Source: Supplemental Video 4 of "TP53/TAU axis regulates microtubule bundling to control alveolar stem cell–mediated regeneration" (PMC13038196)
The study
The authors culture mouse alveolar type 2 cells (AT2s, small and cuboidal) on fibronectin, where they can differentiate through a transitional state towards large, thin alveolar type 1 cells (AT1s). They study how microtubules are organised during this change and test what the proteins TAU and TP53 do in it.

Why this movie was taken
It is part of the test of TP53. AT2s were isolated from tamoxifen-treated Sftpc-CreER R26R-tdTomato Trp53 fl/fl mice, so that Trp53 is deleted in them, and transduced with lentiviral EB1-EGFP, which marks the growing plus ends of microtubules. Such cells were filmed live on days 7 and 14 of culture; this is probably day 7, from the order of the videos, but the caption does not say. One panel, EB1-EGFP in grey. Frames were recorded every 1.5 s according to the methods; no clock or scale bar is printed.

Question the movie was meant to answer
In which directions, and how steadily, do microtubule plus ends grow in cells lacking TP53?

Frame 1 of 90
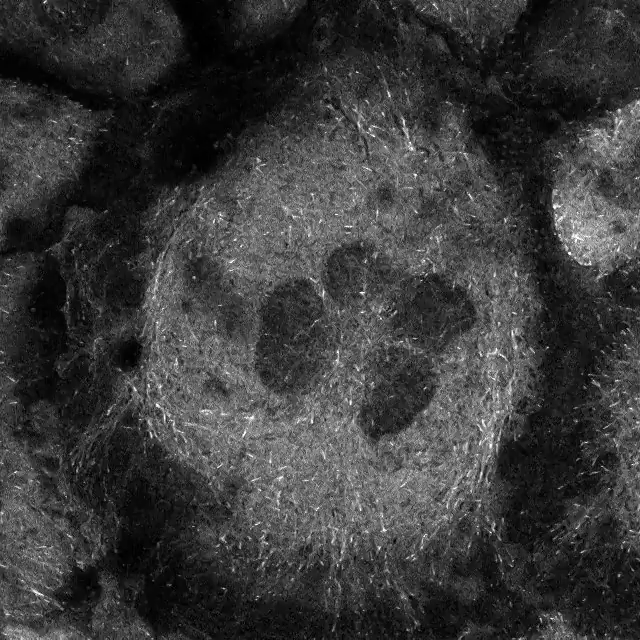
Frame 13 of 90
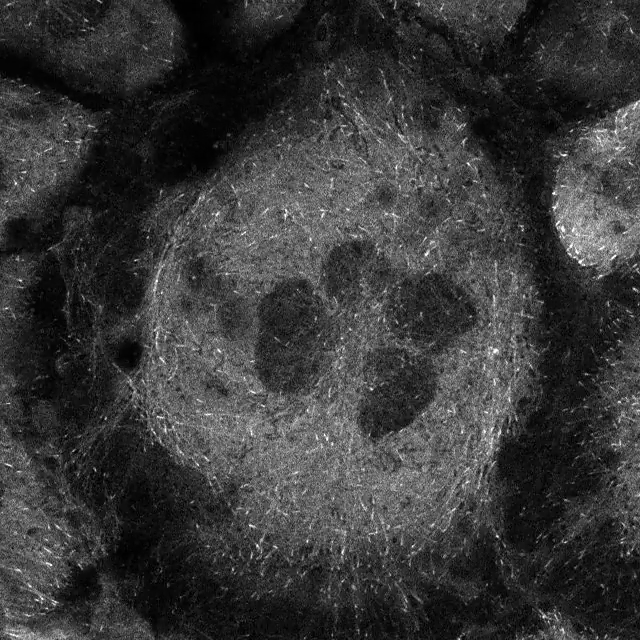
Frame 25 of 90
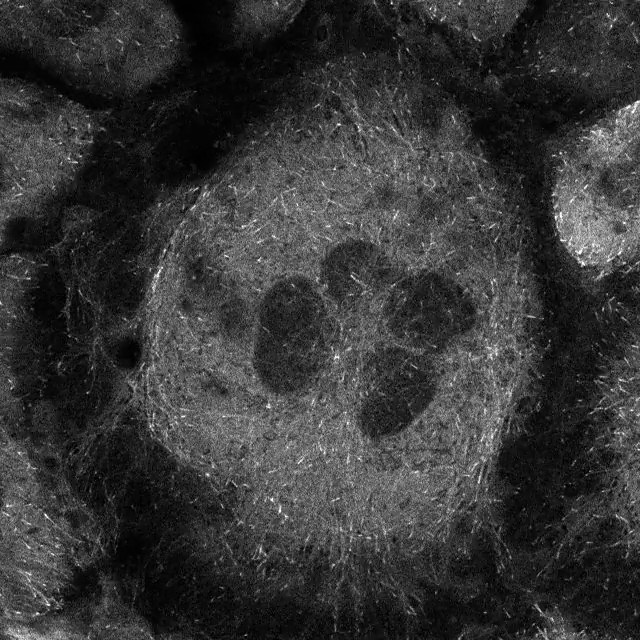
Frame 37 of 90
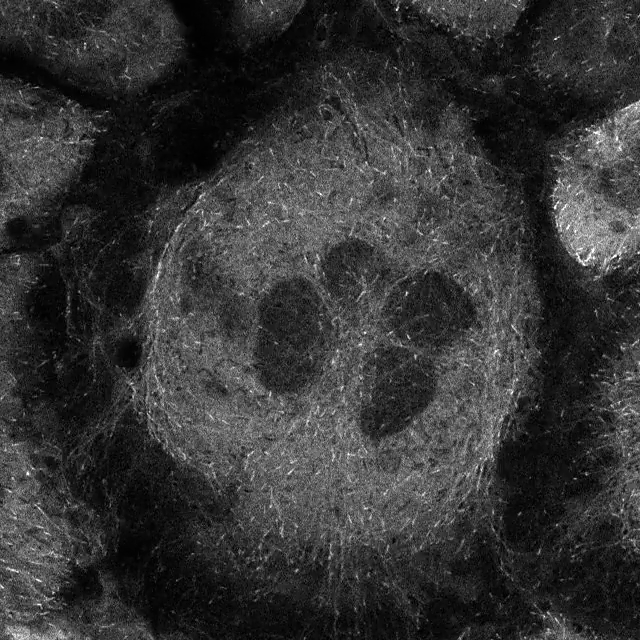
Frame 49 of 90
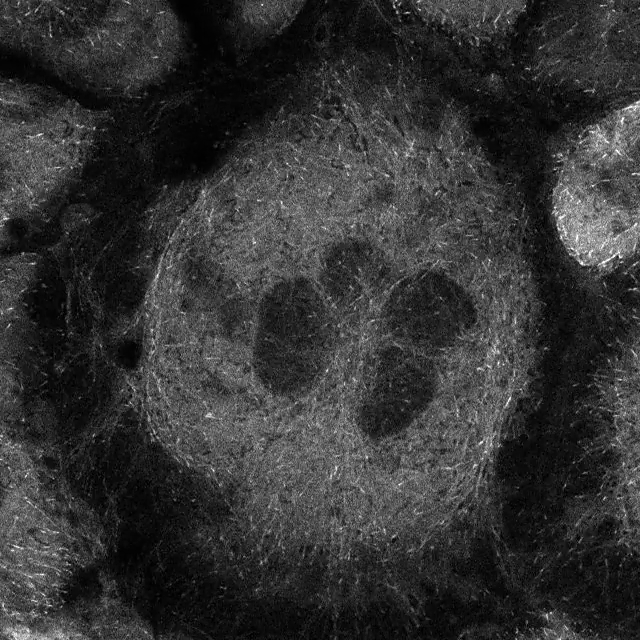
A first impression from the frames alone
One very broad Trp53-deleted cell holds four nucleus-like compartments grouped around a shared strip of cytoplasm. Seen: four large, smooth, EB1-poor bodies keep their positions for the whole movie, with no cell border visible between them. Their outlines become rounder and clearer late on. Established: p53 normally arrests cells after failed cytokinesis, so its loss can permit growth with extra nuclei. Inference: the cell may be multinucleate through failed division or fusion, or may have one lobed nucleus. The background does not mention this. It matters because extra nuclei and centrosomes could themselves set the microtubule layout, confounding a direct TP53 effect on plus ends.

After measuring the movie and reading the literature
Four likely nuclei in one p53-deleted cell
One large lung stem-cell-derived cell from a culture lacking p53 very probably contains four nuclei, but the source paper already says that these mutant cells have more than two nuclei and shows a DNA-stained example.

What the movie cannot test comes first: it has no DNA stain, z-stack or earlier history, and holds one fully visible cell. Neighbours are cut by the frame edge and their nuclei cannot be counted.

Within those limits the observation is right. The large cell holds four EB1-poor bodies that stay in place (drift 0.2 px) and keep 0.50-0.60 of the cytoplasmic signal. Line profiles between all six pairs cross bright cytoplasm (maximum 89-124 early, 57-100 late), while profiles inside three of the bodies do not (47-65 early, 35-44 late). No cell border crosses the group. The late 'rounder and clearer' outlines are a small change (solidity up 0.05-0.07) during a 25% fall in cytoplasmic signal; fading, fewer comets or focus could explain it.

That these are nuclei is an inference, but a strong one. Video 5, the other Trp53-deleted cell, has three grouped, notched bodies beside much darker holes. Of two control EB1 movies, one shows a single notched body with two smaller dark areas and one shows no nucleus that can be resolved. Two of two deleted cells against none of one readable control is no test of a TP53 effect.

The source paper already reports it. Figure 5B shows a deleted cell with three or four DAPI-positive bodies in a similar cloverleaf, and the text says that 'mutant cells exhibited more than 2 nuclei', linking this to gamma-tubulin and cytokinesis. The background given to the first reader left this out.

Evidence against a simple TP53 reading: TP53-positive cells in the same paper are often binucleate, so the culture itself gives two nuclei; lobed nuclei occur; and I found no count in the text or figures seen. Cause and route are therefore untested here. Failed cytokinesis tolerated without p53 is likeliest, since extra centrosomes normally trigger p53 arrest and p53 loss raises ploidy (PMC5287111), and cells lacking p53 are described as often multinucleate (PMC3839920). Fusion is not excluded.

The one point left is methodological: the plus-end measures in Figure 5F are not split by nuclear number, nor does the Discussion raise it. These movies cannot show whether it matters.

Verdict: a correct observation, already in the source paper and of a well-known kind. Interest is low.

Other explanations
1. One or more lobed nuclei joined outside the plane, about 8%. For: notched bodies in Video 5, elongated left body in Fig. 5B. Against: bright cytoplasm between all six pairs.
2. Vacuoles or microtubule-poor holes, about 2%. For: control AT1s have large holes; Fig. 5B bottom shows a deleted cell with several TUBA1A-ringed spaces that I cannot call nuclei. Against: black holes in Video 5 are far darker than the nucleus-like bodies beside them; here the bodies hold 0.50-0.60 of cytoplasmic signal.
3. Several overlapping cells, below 1%. Against: no border, one microtubule array.
4. Extra nuclei as a general culture effect, not a TP53 effect, about 25%. For: TP53-positive cells in the paper are often binucleate (Fig. 1E by DAPI; apparent pairs in Fig. 1C day 9 and Fig. 1F; a small third hole beside the pair in Fig. 1C day 5; Fig. 3B Mapt-gRNA cell). Against: the paper's statement of more than two nuclei in mutants.
5. Fusion as the route, about 15%. Not testable here.

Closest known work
Nearest: PMC13038196, the source paper (opened): same genotype, culture and finding, partly with DAPI, with the cytokinesis explanation. Left as new: nothing in the observation; only the unanalysed question whether nuclear number affects plus-end behaviour.
PMC5287111 (opened): failed cytokinesis and extra centrosomes activate p53 through the PIDDosome; p53 knockdown (A549) or loss (mouse hepatocytes) raises ploidy. Same principle, other cells.
PMC3839920 (opened in passages): says multinucleation and centrosome amplification are at high basal levels in cells lacking functional p53; fibroblasts.
PMC554097 (search opening only): argues against a general tetraploidy checkpoint, a caution on the mechanism.
PMC6028540 (search opening only): centrosome amplification increases on p53 loss in Barrett's oesophagus.

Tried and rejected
Lobed nucleus in this plane: rejected by 6 of 6 inter-body profiles with a within-body control. Vacuoles: bodies hold about half of cytoplasmic signal. Drift or repeated frames: 0.2 px, none. Late rounding as a nuclear change: not accepted, since fading, fewer comets or focus could give it. Counting nuclei in neighbours: tried, not possible, all cut by the edge. Comet tracking by nuclear number: not done, no mononucleate deleted cell to compare. My first count of 'at least four' DAPI bodies in Fig. 5B was too high; on enlargement it is three or four.

